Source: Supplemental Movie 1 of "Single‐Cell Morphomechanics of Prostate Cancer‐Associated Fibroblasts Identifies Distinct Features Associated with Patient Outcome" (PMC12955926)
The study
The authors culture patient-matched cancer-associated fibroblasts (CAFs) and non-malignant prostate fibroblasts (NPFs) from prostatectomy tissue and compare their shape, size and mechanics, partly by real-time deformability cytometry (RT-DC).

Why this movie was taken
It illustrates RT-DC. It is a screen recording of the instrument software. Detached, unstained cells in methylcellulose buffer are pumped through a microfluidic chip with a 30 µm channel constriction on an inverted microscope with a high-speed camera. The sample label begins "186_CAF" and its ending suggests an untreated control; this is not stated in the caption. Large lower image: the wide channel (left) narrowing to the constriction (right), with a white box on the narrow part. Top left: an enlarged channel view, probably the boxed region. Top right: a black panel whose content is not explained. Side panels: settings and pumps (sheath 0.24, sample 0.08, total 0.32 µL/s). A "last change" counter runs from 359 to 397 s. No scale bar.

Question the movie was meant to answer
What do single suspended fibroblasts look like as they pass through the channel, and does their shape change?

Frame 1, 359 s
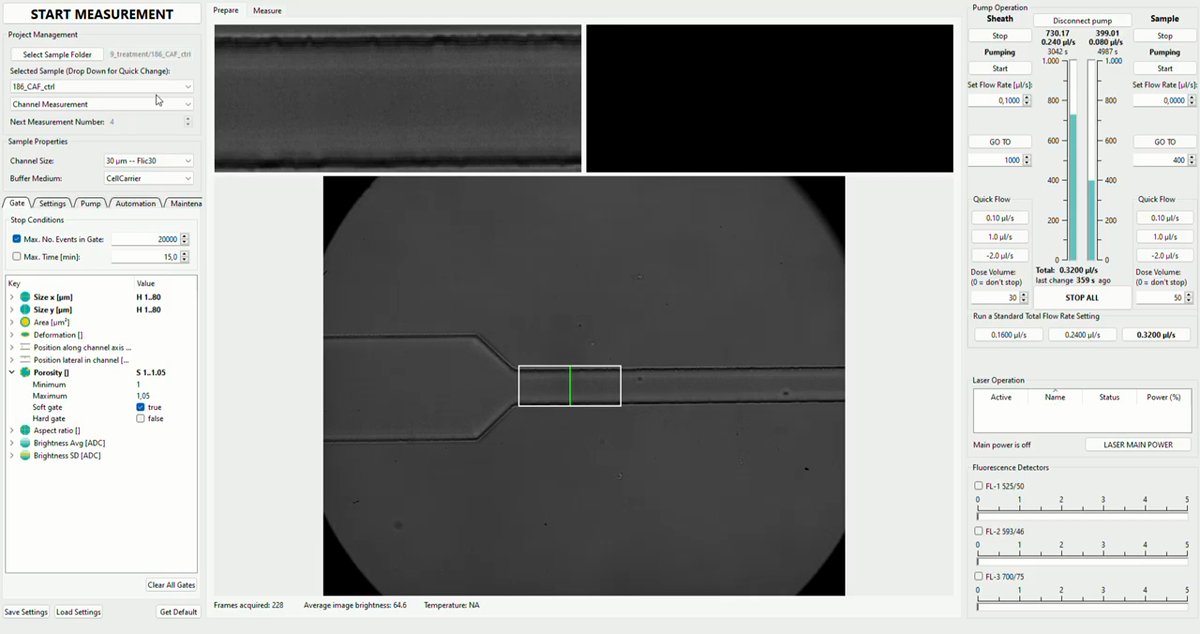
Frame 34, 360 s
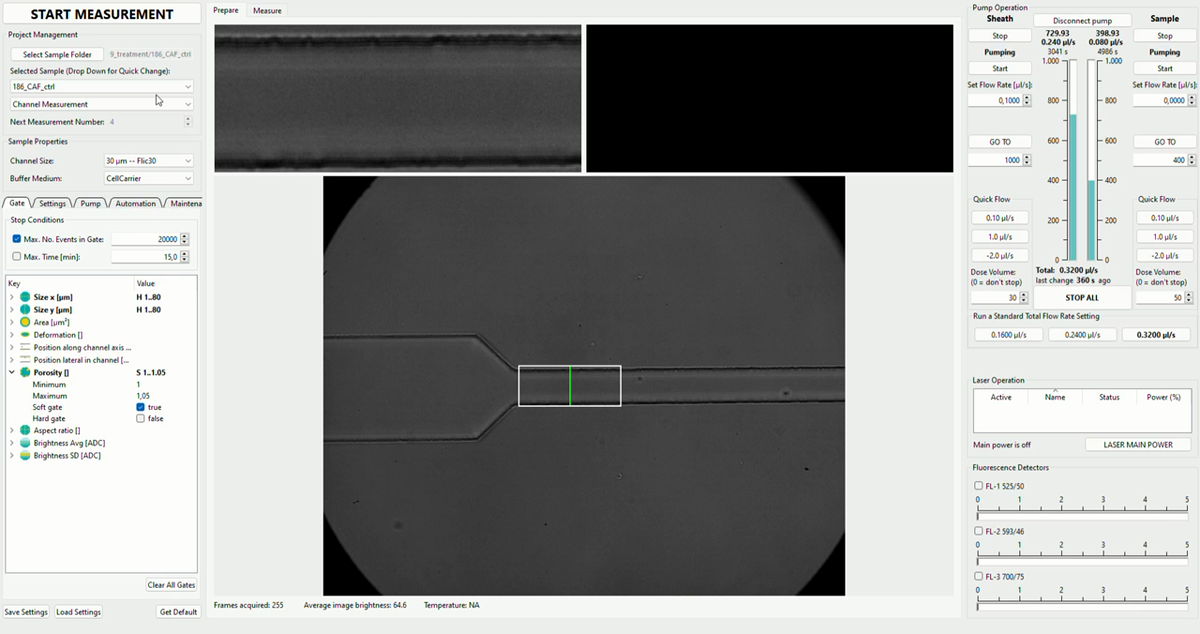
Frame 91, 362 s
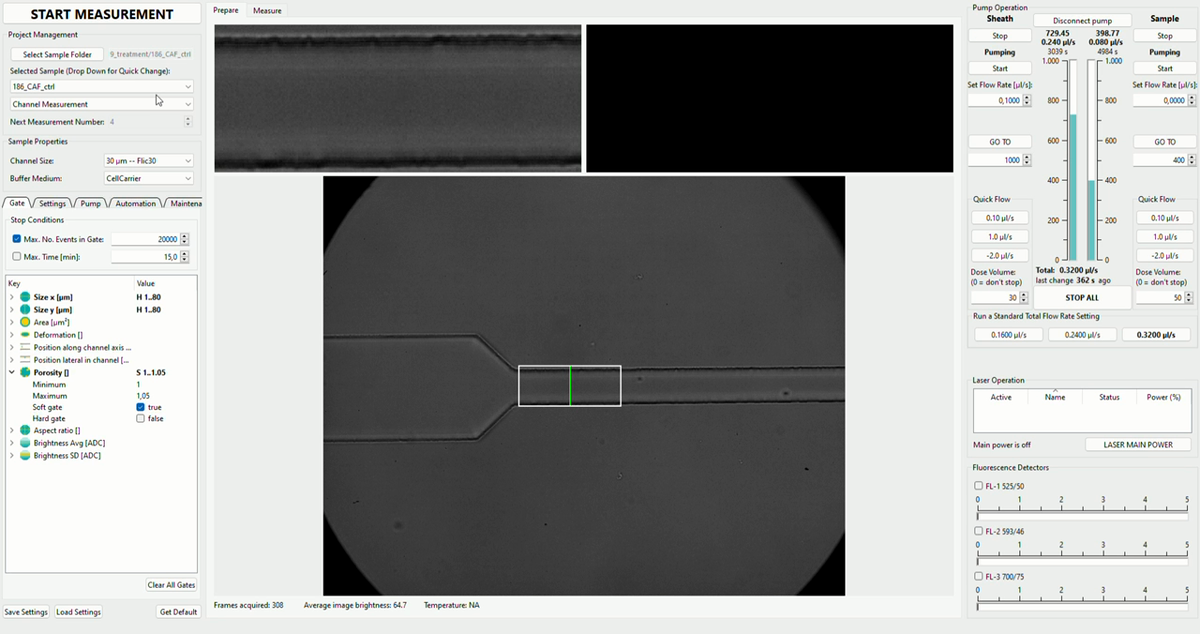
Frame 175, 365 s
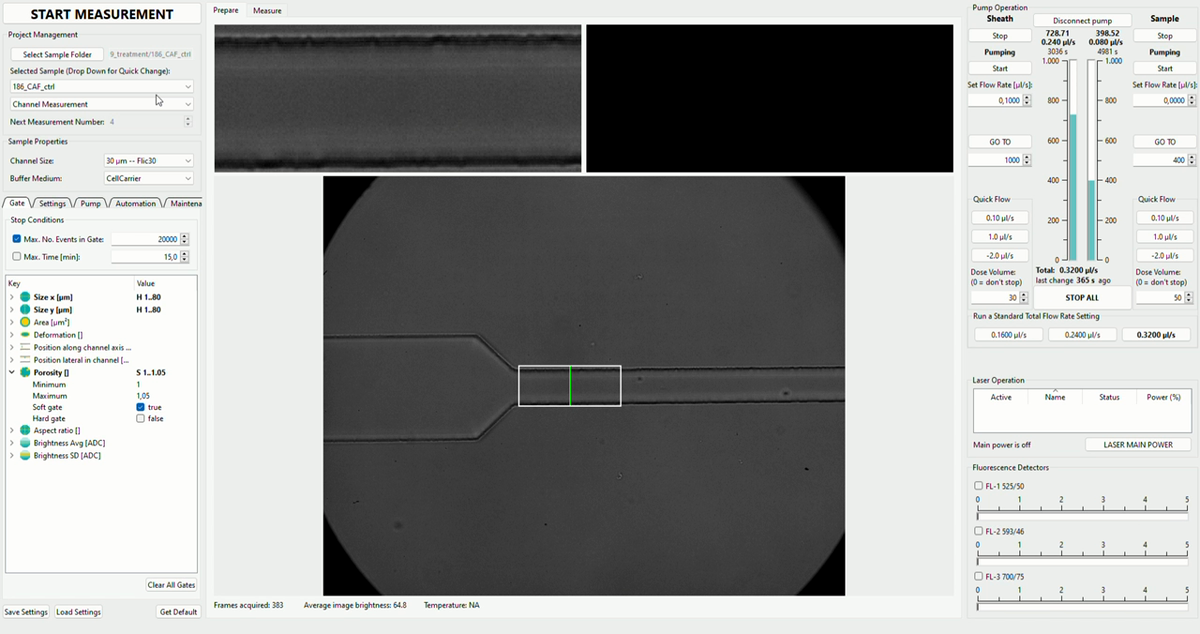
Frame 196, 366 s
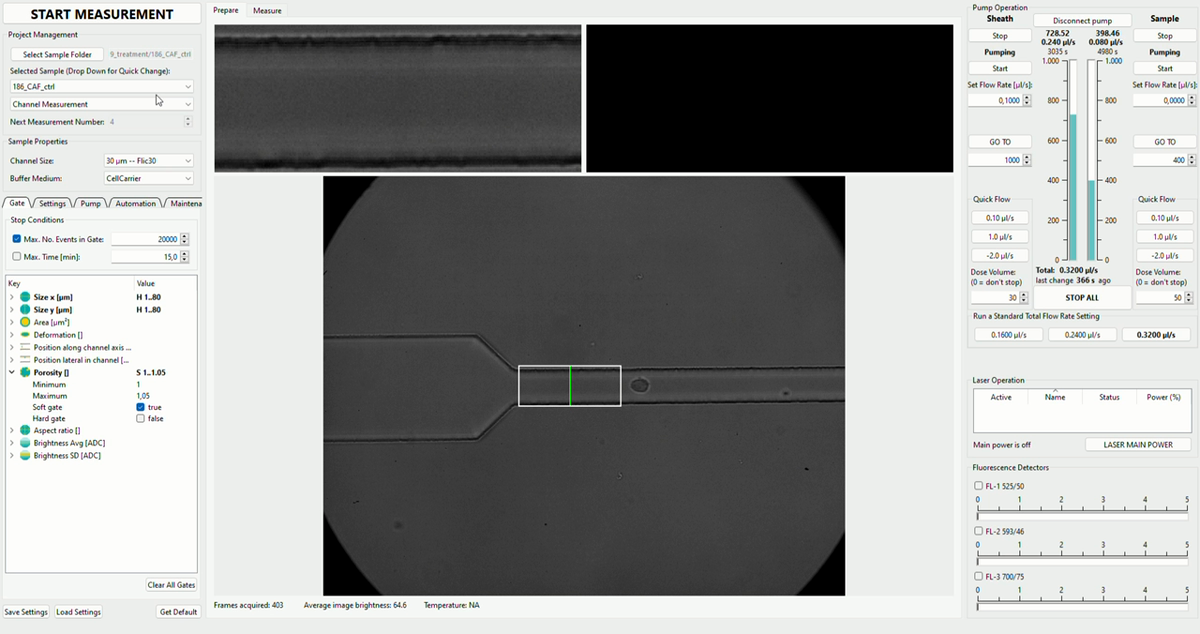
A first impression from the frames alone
Flow direction was never shown: cells may be leaving the constriction and recovering, rather than entering and deforming. No single cell is followed between display images, so left-to-right flow was an assumption in the notes; the background does not state it. In standard RT-DC the measuring region usually sits near the end of the roughly 300 µm constriction, and here the box sits at the junction. If flow runs from narrow to wide, several oddities resolve together. The blunt end and narrow end become the usual blunt-backed, narrow-fronted bullet (masks at frames 398 and 742 narrow toward the wide channel). Narrowed cells already in the wide channel become cells still recovering. The higher length-to-width ratio far from the junction (about 1.5, against 1.4 nearer and 1.1 in the wide channel) becomes fading inlet stretch followed by release. The movie would then show fast, largely elastic shape recovery. Against this, the roughly 60 µm cluster in the wide channel at 396 s is easier to picture before a 30 µm constriction, and the box could have been placed at the inlet while the software was in its Prepare view.

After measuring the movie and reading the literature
Cells are leaving the narrow channel, not entering
No cell is followed in this movie, but 67 of 71 cells in the wide channel and 70 of 78 in the narrow one are narrower on the left, and the paper's own drawings run the flow leftward, so the cells are most likely leaving the narrow channel and rounding up rather than entering it.

The decisive test cannot be run: no cell appears in two consecutive images, because the display updates about 25 times a second while a cell should cross the visible constriction in under a millisecond. A second test, cells flattened across the flow just outside the junction, came out negative: only 3 of 71 wide-channel objects are wider than long. Direction therefore has to be inferred.

The inference is still strong. The narrower end points left in 67 of 71 cells in the wide channel, 70 of 78 in the constriction and 274 of 279 software masks in Movie 2, the preceding run of the same sample at the same spot. Skew measured across the channel, as a control, is near zero. In tracked cells in a similar chip, stretch is greatest at the inlet and bullet asymmetry at the outlet. Here, with cell area held fixed, asymmetry grows from right to left along the constriction (rho 0.39, p=0.0004) while elongation falls (rho 0.27 with rightward position, p=0.016). Elongation then drops from 1.23 at the mouth (n=8) to 1.06 just outside (n=14). Cells entering from the left would have to arrive narrow end last.

The paper's drawings agree. Figure 3a shows cells and sheath fluid coming from a reservoir on the right, with the measuring box at the left end of the constriction. The graphical abstract uses the same direction. The passages of text read do not state it for the movies.

Some results weigh the other way. Elongation is not perfectly monotonic in the box. Within Movie 2's short box there is no trend in asymmetry (p=0.58) or elongation (p=0.09). A very large clump fills much of the wide channel at 396 s, which is easier to picture before a constriction, although long clumps also occur inside it (frames 321 and 419). An optical bias cannot be fully excluded without beads. I put right-to-left flow at about 93%.

So, in this one CAF sample, wide-channel cells are probably recovering and should not be read as undeformed controls. What is seen is shape by position; recovery of any individual cell, its speed and its cause are untested. Rounding after a channel is known in HL60 cells and vesicles, so the biology is ordinary. The hint that asymmetry outlasts stretch is weak, since one of four segmentations shows it fading. The main value is reading the movie the right way round.

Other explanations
A. Left-to-right flow, cells entering and slowly lengthening (about 0.05). For: length/width does rise from junction to far right; the clump at 396 s (frame 1047) fills much of the wide channel and is easier to picture before a constriction. Against: 67/71 cells in the wide channel would be asymmetric before entry with the narrow end behind; asymmetry would be weakest far downstream (16/20, median -0.014) and stronger upstream (median -0.038, p=3e-6), opposite to tracked cells; no stretch peak at the mouth; two source drawings run the other way. Long clumps do occur inside the constriction at frames 321 and 419, so the clump does not decide it.

B. Optical or segmentation bias makes cells look narrow on the left (about 0.05 as the main cause of the sign). Partly open: no symmetric bead control exists. Against: skew changes with position at fixed area, is near zero across the channel, and large cells show square right ends by eye.

C. Different cells at different positions, by size: area does not change along the constriction (rho 0.02, p=0.89). Low.

D. Pump reversed or stopped: sheath volume falls 730.17 to 721.01 and sample 399.01 to 395.97 in 38 s, as set. Very low.

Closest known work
Nearest: PMC6346011 (opened in passages), tracked HL60 cells in a 30x30 µm, 300 µm channel; stretch peaks at the inlet, bullet asymmetry is greatest at the outlet. Same trends; differs in cell type, single-cell tracking and 8 nl/s.
PMC9054269 (opened in passages): round before entry, ellipsoid at inlet, bullet at channel end.
PMC12716234 (opened in passages): vesicles, bullet at the end portion, spherical again after leaving.
PMC12313328 (opened in passages): HL60 cells stretch in narrow zones and relax to a sphere in a cavity, >=11,000 frames/s.
PMC5999349 (opened in passages): modulus rests on steady-state hydrodynamics.
PMC7303906 (not opened; search hit): red cells leaving a constriction.
Left as new: only the correct reading of this movie, and that the same rounding is seen, untracked, in one prostate CAF sample.

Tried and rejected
Frame pair of one cell: impossible at this display rate. Two panels as a time-offset pair: same instant. Crosswise flattening: not found (3/71 below 1). Thin protrusions in Movie 2: 6 left, 3 right, too few. Trends inside Movie 2's box: none. First wall match spoiled by interface pixels, redone on the bottom wall. Correction to my first draft: the large clump at 396 s is real (frame 1047) and I had discussed a different one at frame 397.

